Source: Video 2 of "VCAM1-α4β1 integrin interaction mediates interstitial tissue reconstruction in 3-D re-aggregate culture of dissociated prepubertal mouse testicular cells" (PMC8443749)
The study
The authors dissociate testes of prepubertal mice and culture the cells to ask how interstitial tissue, which contains Leydig cells and CD34+ mesenchymal (stromal) cells, is rebuilt. They test adhesion molecules with function-blocking antibodies.

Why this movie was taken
It is the control-antibody condition for live imaging of the two cell types together; other movies show Leydig cells alone or mixtures given blocking antibodies. Leydig cells sorted from Ad4BP-BAC-EGFP mice carry EGFP (green; considered mostly adult-type). Sorted CD34+ cells have no GFP and are seen only in bright field (grey). Both were treated with control hamster and rat antibodies (label "CtrlAb(ham,rat)"; "Lyd" = Leydig cells). The Leydig cells were warmed for 30 min, then both were put on a collagen-coated glass surface at 34 °C. Single panel, GFP merged with bright field, one confocal slice plane, 10x objective, images every 15 min; the printed clock runs from 0 to about 24 h. Scale bar 105 µm.

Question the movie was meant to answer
How do CD34+ cells and Leydig cells behave towards each other when cultured together?

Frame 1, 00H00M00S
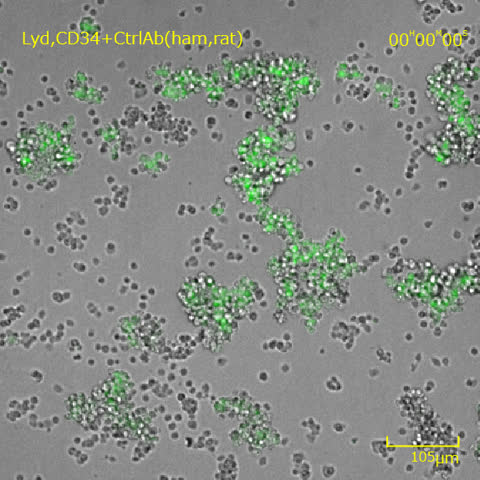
The two cell types here normally share the space between the seminiferous tubules. Leydig cells make androgens and tend to lie in clusters near blood vessels, while CD34+ stromal cells are thin, branching mesenchymal cells that in intact testis wrap tubules and form a network around the Leydig cells and vessels. Dissociation has erased that arrangement, so the cells must rebuild it through their own adhesion and motility. The control antibodies should leave adhesion molecules working, making this the baseline for the blocking experiments.

At the start, the Leydig cells are already stuck together: nearly all the EGFP lies in irregular, lobed clumps, some linked by narrow bridges and reaching over 100 µm. They probably began adhering during the 30 min warming, helped by settling. Many EGFP-negative round cells, presumably mostly CD34+, sit between them singly or in small groups, and one larger clump is almost free of EGFP. Unlabelled cells within the EGFP clumps could be CD34+ cells or Leydig cells that are dim or out of the focal plane.

Almost no cell has spread or extended processes on the collagen, and the clumps have ragged edges with individual cells still distinct. Contact exists, but compaction and organised tissue do not yet.

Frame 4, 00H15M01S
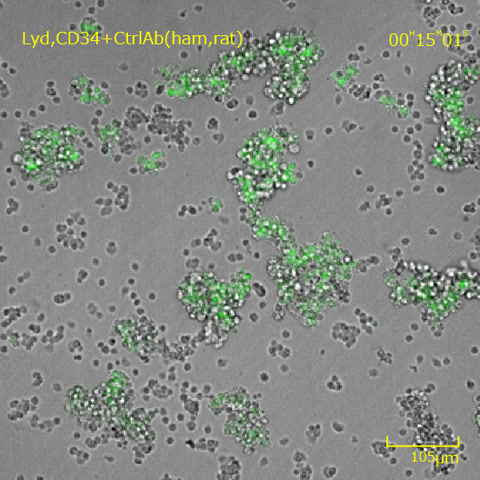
The Leydig-rich aggregates are beginning to pull in on themselves, although they are still only loosely anchored to the collagen. Several have lost ragged projections: the aggregate cut off by the right edge of the field has drawn in its pointed flank, and the heart-shaped and largest central aggregates have slightly shorter lobes. This is probably early compaction, as cells enlarge their adhesive contacts and actomyosin tension shortens the free edge, but settling or rotation in one focal plane could contribute.

The long upper aggregate has swung about 30 µm away from the one beneath it, widening the gap and leaving a few EGFP-negative cells there. Its cells stay joined as it bends, so their mutual adhesion holds better than their grip on the substrate. Nearby single cells hardly move, which argues against whole-field drift, though fluid motion could still push a tall, weakly attached clump.

The scattered EGFP-negative cells remain mostly round, with no clear directed migration toward Leydig cells yet.

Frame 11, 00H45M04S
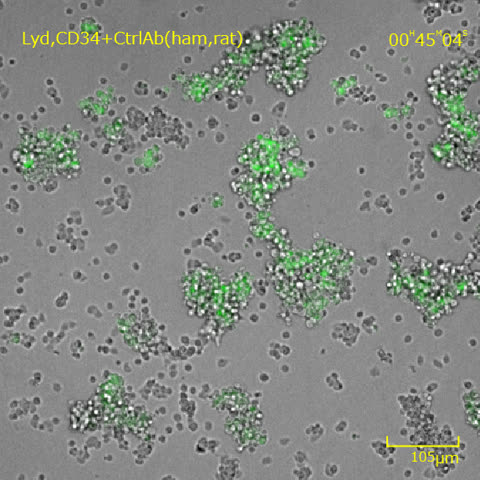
The Leydig-rich aggregates keep compacting, and they do it by tightening contacts they already have rather than by recruiting new cells. In the long upper aggregate, the free arm has shortened by roughly 25 µm and bunched into a denser end, while its broad end has stayed near its place. The lower-left aggregate has also drawn in its flanks, and some small EGFP clusters are rounder. Cortical actomyosin pulling through cell–cell adhesions would explain this, since loosely held edges can slide inward over the collagen.

The narrow bridge below the central aggregate thinned at its neck but still joins it to the large one beneath, so those contacts bear strain.

Most scattered EGFP-negative cells are still round, and their clumps have changed much less. A few are beginning to interact with the surface or their neighbours: one between the two central aggregates is elongated and briefly showed a thin process toward Leydig cells, and tapered protrusions emerge at the tail of the heart-shaped aggregate. These could be early CD34+ spreading, but identity is uncertain without a label.

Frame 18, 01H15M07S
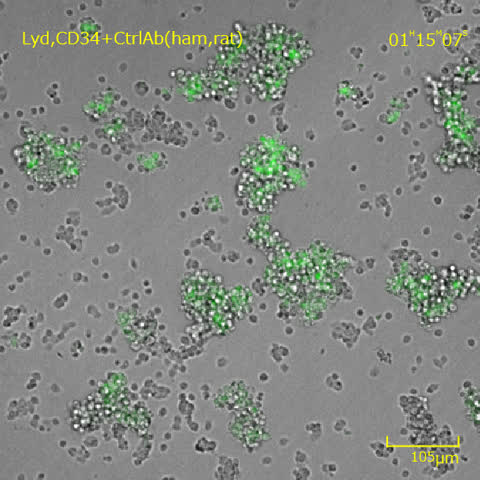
The Leydig-rich aggregates are now folding and rounding as connected masses, with contacts between lobes drawn together. In the upper aggregate, the broad lobe has swung about 25–30 µm toward the arm, narrowing the cleft between them. The heart-shaped aggregate has filled out and drawn in its tail. Cell–cell adhesion plus cortical tension probably drives this, with a weak grip on collagen letting whole lobes slide or roll.

Below the central aggregate, the bridge cells have bunched toward the larger mass, leaving the neck so thin that it may be parting; one focal plane cannot confirm a break. The aggregate cut off by the right edge of the field has narrowed and its flank has straightened, although the fading of its EGFP-bright lobe may reflect rotation out of focus.

The tapered protrusions at the heart's tail are gone, so they were not stable spreading. A few small EGFP-negative groups look slightly longer and smoother, perhaps early adhesion, but most single cells remain round and nearly stationary. No directed CD34+ recruitment is evident.

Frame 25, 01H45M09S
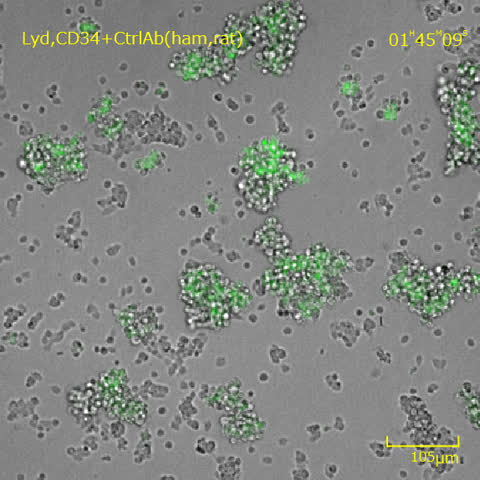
The Leydig-rich aggregates still hold together better than they hold to the collagen, and tension is now breaking their weakest links. The upper aggregate has moved roughly 25–35 µm farther from the central one; its broad lobe shifted first and the arm followed, as if towed through cell–cell contacts, though fluid motion could contribute. Below the central aggregate, the doubtful neck is now a clear gap in this plane, and the bridge cells have rounded up against the larger mass, as expected when a strained contact fails and the tissue recoils.

The heart-shaped aggregate has pulled in its lower end and left behind the chain of EGFP-negative cells that touched it. Those cells probably grip the collagen more firmly than they bind the aggregate at this stage.

Near the upper-right aggregate, two small EGFP-positive groups have gathered into one. Most EGFP-negative cells remain round and nearly stationary, so compaction is still local, without visible long-range recruitment.

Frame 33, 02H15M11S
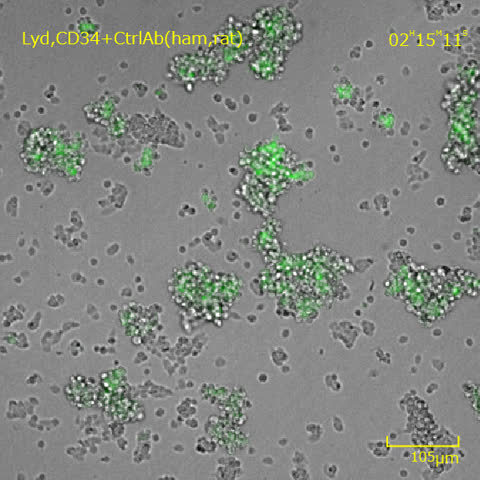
The Leydig-rich aggregates are still changing shape, and contacts can apparently re-form as well as fail. The central aggregate's lower end and the bridge cells, still apart midway through this interval, now meet or nearly meet. The earlier break was therefore not a lasting separation, though one focal plane cannot prove adhesion. EGFP-bright cells have appeared in the bridge, more likely because the clump turned into focus than through new expression.

The lower-left aggregate has pinched between its EGFP-poor and EGFP-rich lobes, each of which has rounded. Stronger cohesion within lobes than between them could explain this; differential adhesion between cell types is possible but untested here. The central aggregate's short EGFP-positive arm has lengthened by roughly 10 µm, perhaps the first Leydig cells to grip the collagen.

The EGFP-negative clump at upper left has a smoother, more angular edge and less distinct cells, suggesting that probable CD34+ cells are tightening contacts and flattening. Most single cells remain round, with no clear recruitment.

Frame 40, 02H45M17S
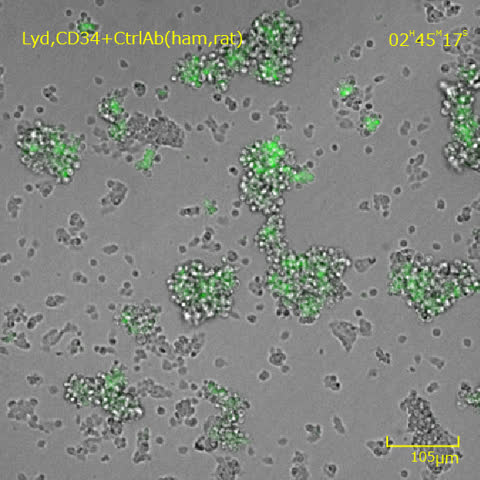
Loose groups are now drawing together while the probable CD34+ cells begin to grip the collagen. Near the upper right, the lower of two small EGFP-positive groups moved about 20–25 µm, mostly in the second half of the interval, which brought the pair about 13 µm closer. EGFP-negative cells lie between them and some look elongated, so they could be pulling the groups together, but no continuous link is visible and passive drift is possible.

The central aggregate has filled its lower lobe into a rounder mass. It stayed in contact with the bridge throughout, which strengthens the case for renewed adhesion. The lower-left aggregate still has its pinched lobe, joined by a neck that varies in width, but that lobe, EGFP-poor earlier, now shows EGFP inside. The earlier contrast was therefore partly a matter of focal plane, and the pinch gives little support for differential adhesion between cell types. The heart-shaped aggregate has rounded its lower edge.

Below the largest aggregate, an EGFP-negative cluster has changed from lobed to a smooth, pointed triangle, as expected if cells flatten under tension between substrate anchors. Many other EGFP-negative cells remain round, so spreading is still patchy.

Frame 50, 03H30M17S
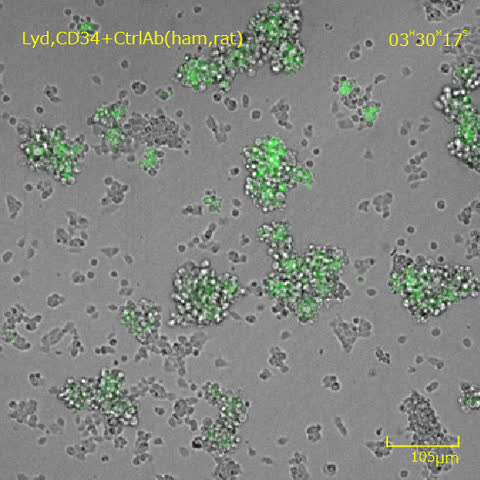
The two small EGFP-positive groups near the upper right are being joined through EGFP-negative cells, the first good hint that the two populations may assemble together. The lower group moved about 15 µm closer, and the cells between now form a nearly continuous bridge to its neighbour. This makes pulling by the intermediates, possibly CD34+ cells, more plausible than passive drift, although without a label they could also be dim Leydig cells.

The central aggregate has lost its bridge again: a gap of roughly 15 µm opened as the bridge cells bunched toward the largest aggregate. The renewed adhesion I favoured was therefore weak at best. The EGFP-positive arm bent while its tip moved little, consistent with local grip on collagen, and the EGFP newly bright in the lower lobe probably reflects rotation into focus.

The EGFP-negative clump at upper left again shows distinct cells and a ragged edge, so its earlier smoothing was not lasting flattening. Most single cells remain round and nearly stationary.

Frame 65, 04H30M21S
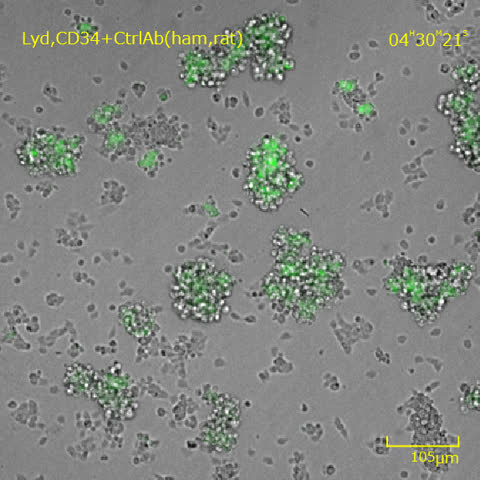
The Leydig-rich aggregates are absorbing their projections, showing that internal tension still outweighs their hold on collagen. The central aggregate drew in its EGFP-positive arm by about 15–20 µm, mostly within the first half hour, and became pear-shaped. The grip I inferred at that tip was therefore weak or temporary. The former bridge swung roughly 20–25 µm and folded into the largest aggregate, as expected if cells enlarge shared contacts and reduce exposed edge. The heart-shaped aggregate lost its lower corner and is now nearly round, while the lower-left aggregate keeps a notch between its two lobes, so rounding is uneven.

Near the upper right, EGFP-negative cells between the two small EGFP-positive groups have tightened into a compact cord, bringing the groups only about 5–7 µm closer. This fits contraction by intermediate cells, possibly CD34+.

Elsewhere, one EGFP-negative chain has stretched into a tapered shape and the triangular cluster looks more continuous, so probable CD34+ spreading is advancing locally. Most single cells remain round, without clear recruitment to the large aggregates.

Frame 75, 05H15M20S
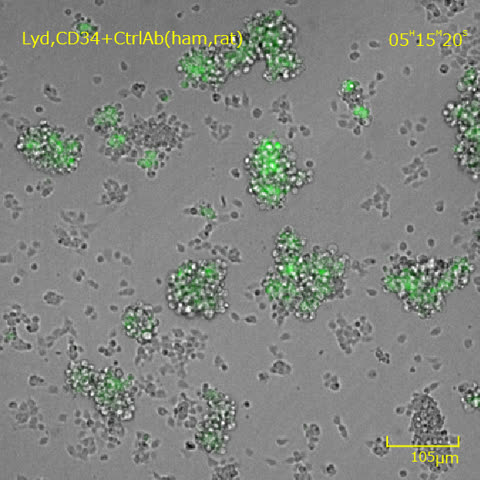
The Leydig-rich aggregates are still remodelling, but opposing movements show that cohesion and contractile tension have not settled. The former bridge lobe of the largest aggregate drew in its side corner, mostly in the first 15 minutes, and became an upright knob. In the upper aggregate, by contrast, the broad lobe's lower end swung roughly 15 µm away from the arm, widening the cleft. The central aggregate then put out a short, EGFP-poor projection, about 15 µm long, ending near a single EGFP-negative cell. Rolling of a weakly anchored mass could expose those cells, so this is not clear recruitment.

The linked pair near the upper right has shortened by only a few micrometres and swung into line, behaving increasingly as one unit, consistent with cohesion through its EGFP-negative cells.

The spreading I called advancing was premature: the triangular cluster again shows separate cells, and the tapered chain has loosened from its spindle-shaped end cell. Probable CD34+ contacts therefore remain short-lived.

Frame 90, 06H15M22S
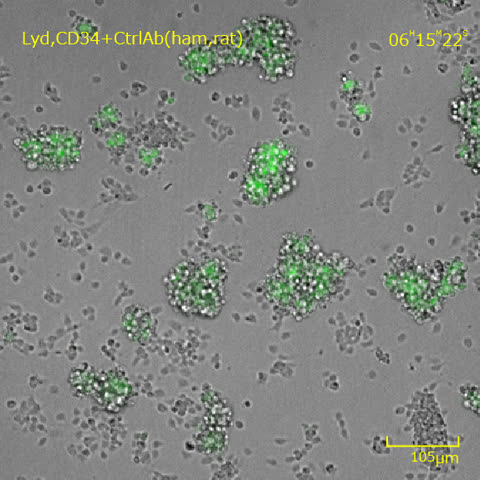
The Leydig-rich aggregates are again smoothing away exposed projections, as expected when cohesion and cortical tension outcompete a weak grip on collagen. The central aggregate took back its EGFP-poor projection over about 45 minutes and became a tilted oval, while the single EGFP-negative cell beside it stayed put. That cell was neither captured nor pulled in, so the projection now looks like transient exposure of the aggregate's own cells. In the largest aggregate, the knob broadened and sank into the body; the lower-left aggregate drew in its lower end by roughly 12 µm, leaving nearby EGFP-negative cells behind. The right-hand aggregate instead opened a deeper V-shaped cleft, so remodelling remains uneven.

A few EGFP-negative groups, presumably CD34+, look more spread: one between the upper-right pair and the right-hand aggregate has flattened with a tapered end, and another at left shows thin processes. Earlier spreading reversed, so this is tentative. The upper-right pair stays linked and shortens slowly, by about 4 µm, and no recruitment to the large aggregates is evident.

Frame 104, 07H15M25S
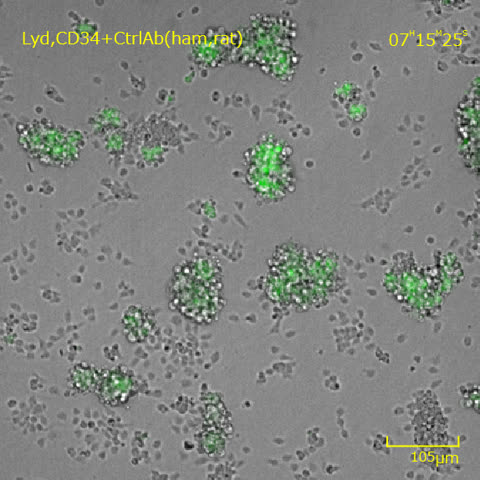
The Leydig-rich aggregates are becoming more compact, while a few single cells show that gripping collagen can compete with staying in the clump. The upper aggregate drew in its arm by roughly 20 µm. An EGFP-positive cell at the arm's edge stayed behind, was briefly joined by a thin tether, and then separated. This is the clearest sign so far of a Leydig cell, or at least an EGFP-positive one, holding the substrate strongly enough for its neighbour contacts to fail.

The largest aggregate absorbed its knob and side point into a smoother, bean-like body, leaving EGFP-negative cells below it. The central one turned upright and became a fuller oval. On the flank opposite its lost projection, its edge now meets a small group including one dark EGFP-negative cell, which tapered toward it but barely moved; the turning aggregate probably made most of that contact. The cell that the projection had approached remains about 20 µm away, uncaptured.

Below the central aggregate, an EGFP-negative cell, possibly CD34+, elongated into a spindle and kept that shape. Spreading remains patchy: the flattened group near the right-hand aggregate again shows distinct cells.

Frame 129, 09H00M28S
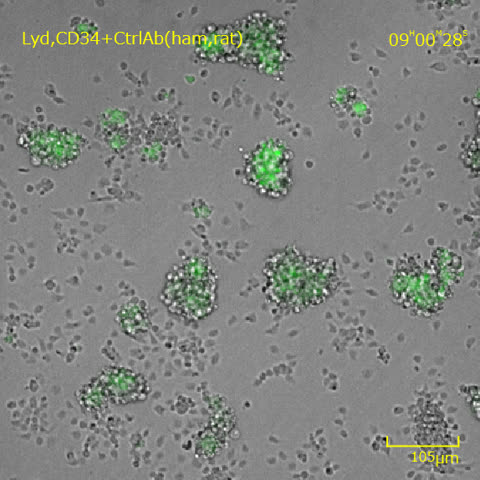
The Leydig-rich aggregates are closing clefts by folding whole lobes together, and EGFP-negative cells may be pulling on one of them. In the lower-left aggregate, the smaller lobe swung roughly 25–30 µm down and under its partner, turning a pinched pair into a bean-like mass. As it did so, from about 7.5 h, EGFP-negative cells beneath sent thin, tapered processes up to the notch between the lobes, and by 9 h a short line of cells joined them to the lobe. CD34+ cells are reported to reach aggregates this way with telopodes (PMC9455925), so traction is plausible, though the aggregate's own tension could swing the lobe and these cells carry no label. The right-hand aggregate bent its arm inward, narrowing the V-shaped cleft to a slit. The heart-shaped aggregate instead bulged on one side.

The EGFP-positive cell left by the upper aggregate stayed put while the aggregate kept its distance, supporting real substrate attachment. The dark cell touching the central aggregate also remained in place without being engulfed.

Elsewhere, probable CD34+ spreading is slow: the group at left has kept thin processes, and one below the largest aggregate has lined up into a curved chain. The EGFP-negative clump at upper left has become smaller and looser, so these cells cohere less stably than the Leydig-rich masses.

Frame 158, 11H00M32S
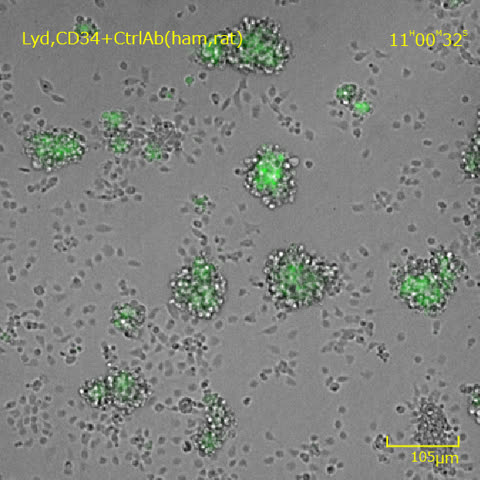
The probable CD34+ cells are starting to behave like migratory mesenchyme and to close on Leydig-rich aggregates, which keep rounding. Beneath the upper aggregate, an elongated EGFP-negative cell raised a forked process toward it. From about 10 h a darker front part, probably a second overlapping cell, moved ahead by roughly 13 µm, and by 11 h its tip met the aggregate's edge. The edge came down by a similar distance, so both sides closed the gap. Under the lower-left aggregate, a loose column of EGFP-negative cells now adjoins the rim. CD34+ cells are reported to approach such aggregates by chemotaxis (PMC9455925); this fits, but two local contacts cannot separate attraction from chance, and the cells are identified only by lack of EGFP. A cell below the central aggregate has become larger and multipolar, suggesting stronger grip on collagen.

The upper aggregate drew in its lower corner by about 12 µm, the largest shortened its side lobe, and the right-hand one largely filled its cleft, consistent with cohesion and cortical tension. The lower-left aggregate split back into two round lobes joined by a narrow waist, so the broad contact I described did not last.

Elsewhere, the curved chain below the largest aggregate has become a loose cluster, and the group at left lost its thin processes, so spreading remains reversible.

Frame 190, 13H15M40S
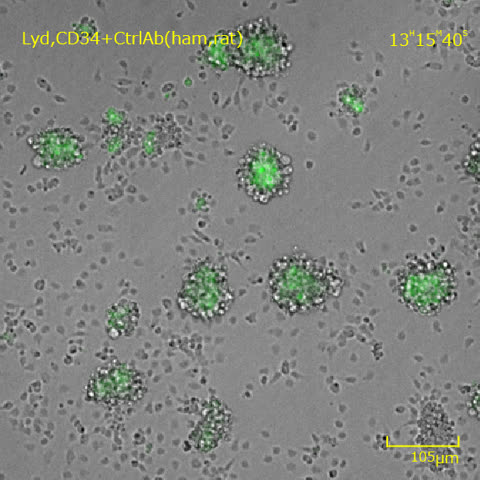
EGFP-negative cells, probably CD34+, are now reaching the upper aggregate one by one. The front cell beneath it crossed the last gap, parted from the spindle-shaped cell behind it by about 11.75 h and sat against the rim by 12.5 h. An oblong neighbour then moved roughly 17 µm and touched the rim by 13.25 h. The spindle itself lost its fork but kept one long process reaching the rim. In published cultures CD34+ cells touch aggregates with such processes and then enter (PMC9455925). Here attraction is likely but local, and cells could be slipping under the aggregate rather than into it.

The Leydig-rich aggregates are also completing fusions. The right-hand one drew in its arm within about the first hour and is nearly spherical. The lower-left one lost its waist gradually, shortening by roughly 20 µm into a single oval. The upper-right pair joined around 12 h and rounded into one core by 13.25 h, as expected if its EGFP-negative intermediates contracted or were drawn in.

In the right-hand and central aggregates, EGFP fills the core and EGFP-negative cells form much of the rim. This could be early sorting with CD34+ cells outside, but similar EGFP-poor rims form in the companion Leydig-only culture, so dim or out-of-plane Leydig cells remain a serious alternative.

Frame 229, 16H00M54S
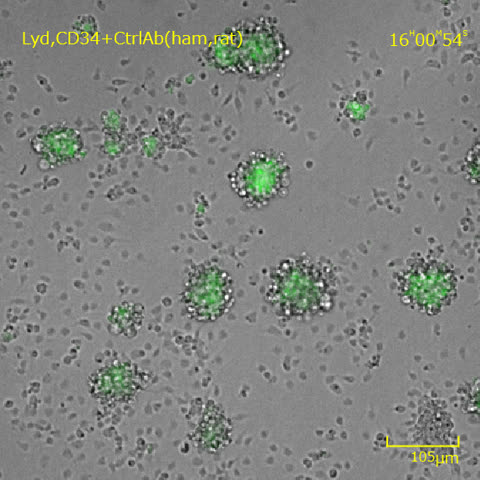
The Leydig-rich aggregates are finishing their rounding while EGFP-negative cells, probably CD34+, keep hold of the upper one. The oblong cell at its rim slipped into or under the aggregate within the first half hour. The spindle beside it kept its long process on the rim throughout, and from about 14–15 h another cell raised a thin, hooked process toward the same edge. Contact lasting hours is stronger evidence than a passing touch that these cells adhere to the aggregate, although no label identifies them. The column of EGFP-negative cells beneath the lower-left aggregate also stayed attached.

The largest aggregate took in its lobe gradually and is now nearly round. In the upper aggregate, the EGFP-rich arm moved about 10 µm closer to the main lobe, filling the cleft between them, though both lobes remain distinct. The upper-right pair stayed merged, so that fusion looks more durable than the earlier joins. The central aggregate shifted about 8 µm yet kept its EGFP-rich core and EGFP-poor rim, which makes a chance orientation less likely; the slice may still miss EGFP in rim cells that bright field shows.

At upper left, the EGFP-negative clump opened up and a spindle cell persists at its edge, as if substrate grip beats cohesion there. The branched cell below the largest aggregate lost its processes, so spreading is still unstable away from the aggregates.

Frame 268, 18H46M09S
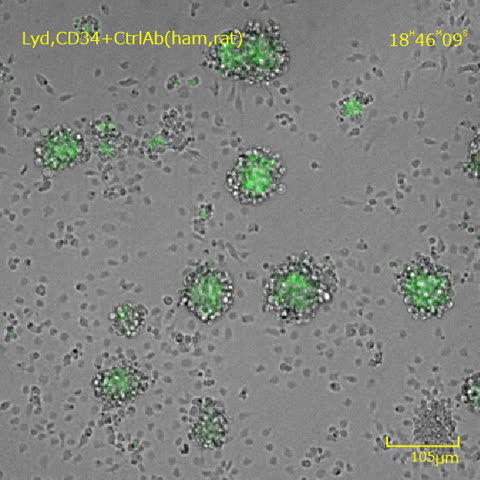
EGFP-negative cells, probably CD34+, are now holding on to two aggregates, and at one they seem to pull. Beneath the upper aggregate, the first spindle kept its process on the rim, its neighbour turned upright and reached the same edge by about 18.5 h, and the hooked cell carried a thin process over 20 µm long to it. Below the heart-shaped aggregate, a cell bridged the gap with a process that touched the rim by about 17.25 h and thickened into a cord; within an hour the rim above was drawn into a point. That deformation at the attachment suggests tension carried through it, though rounding from within could also leave a point. CD34+ cells are reported to touch aggregates with such processes (PMC9455925).

The aggregates themselves round slowly, as expected when little exposed edge remains. The exception is the upper aggregate, where the EGFP-rich arm moved roughly another 10 µm toward the main lobe, so their cores almost meet within a shared EGFP-poor rim. The EGFP-positive pair beside the left-hand aggregate shifted about 10 µm toward it, and the EGFP-positive cluster at upper left stretched toward the adjoining EGFP-negative clump, which tightened again.

More EGFP-negative single cells elsewhere are spindle-shaped or branched, so spreading looks more widespread, although individual shapes still change.

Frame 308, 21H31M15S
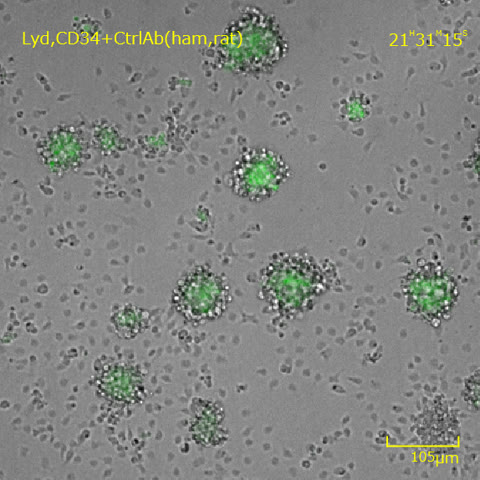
The Leydig-rich aggregates completed two more fusions. In the upper aggregate, the two EGFP-rich cores, still distinct for more than an hour, joined into one rounded core during the last hour or so, leaving a few EGFP-negative cells at its old end. The small pair beside the left-hand aggregate merged shortly after 20 h into a single ball. In both, the EGFP-rich cells pooled in the middle while the EGFP-poor cells stayed outside. The core–rim pattern therefore survives fusion, which fits stronger cohesion among core cells. Since EGFP-poor rims also form in the companion Leydig-only culture, it does not by itself place CD34+ cells outside.

The lower-left aggregate mostly absorbed its side projection, but the column of EGFP-negative cells beneath it stayed attached. The largest kept a side knob of EGFP-poor cells, more clearly set off by a notch, and several EGFP-negative cells lined up below it until, by about 21 h, they formed a chain reaching its rim.

As the upper aggregate drew upward by roughly 15 µm, the processes from the cells beneath were lost around 20–20.5 h and the cells stayed on the collagen, some shortened. The first of these contacts had lasted about 8 h, so it was long-lived but weaker than the cells' grip on collagen or the aggregate's pull. Local attachment is clear; long-range recruitment is not.

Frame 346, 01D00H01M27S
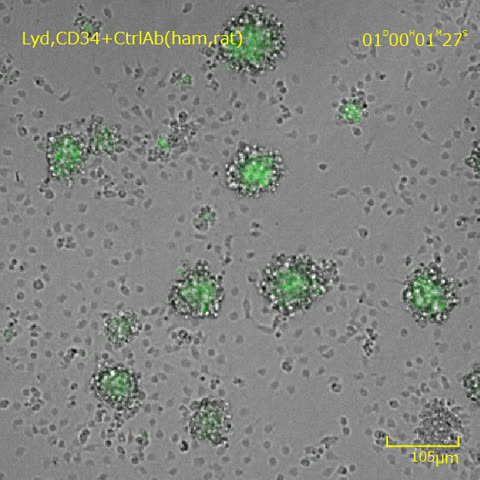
The Leydig-rich aggregates end the day still cohesive and rounding, with EGFP-rich cores and EGFP-poor rims. The lowest aggregate drew its EGFP-poor upper lobe into one ball, while the left-hand aggregate and its small neighbour moved about 10–15 µm closer until their rims met, without their cores joining. The small upper-left cluster also gathered its EGFP into a tighter spot, consistent with Leydig–Leydig cohesion.

The EGFP-negative cells, presumably CD34+, show mesenchymal spreading and local links to aggregates. Between the central and largest aggregates, the multipolar cell extended a long, thin process to a neighbour. Another cell became a tall spindle whose tail reaches toward the chain still hanging from the largest aggregate's rim. At the right-hand aggregate, tapered cells lined up against one side of its rim and a branched cell rounded up beside it. They may be starting a stromal network, but none visibly pulls an aggregate in this interval.

Across 24 h, existing clumps compacted and fused, and a few nearby EGFP-negative cells reached, touched or joined them; long-range recruitment was not visible. CD34+ cells outside and Leydig cells inside is the published reading of such co-cultures (PMC9455925), but Leydig-only clumps also gain EGFP-poor rims, so a CD34 label and other focal planes are needed.

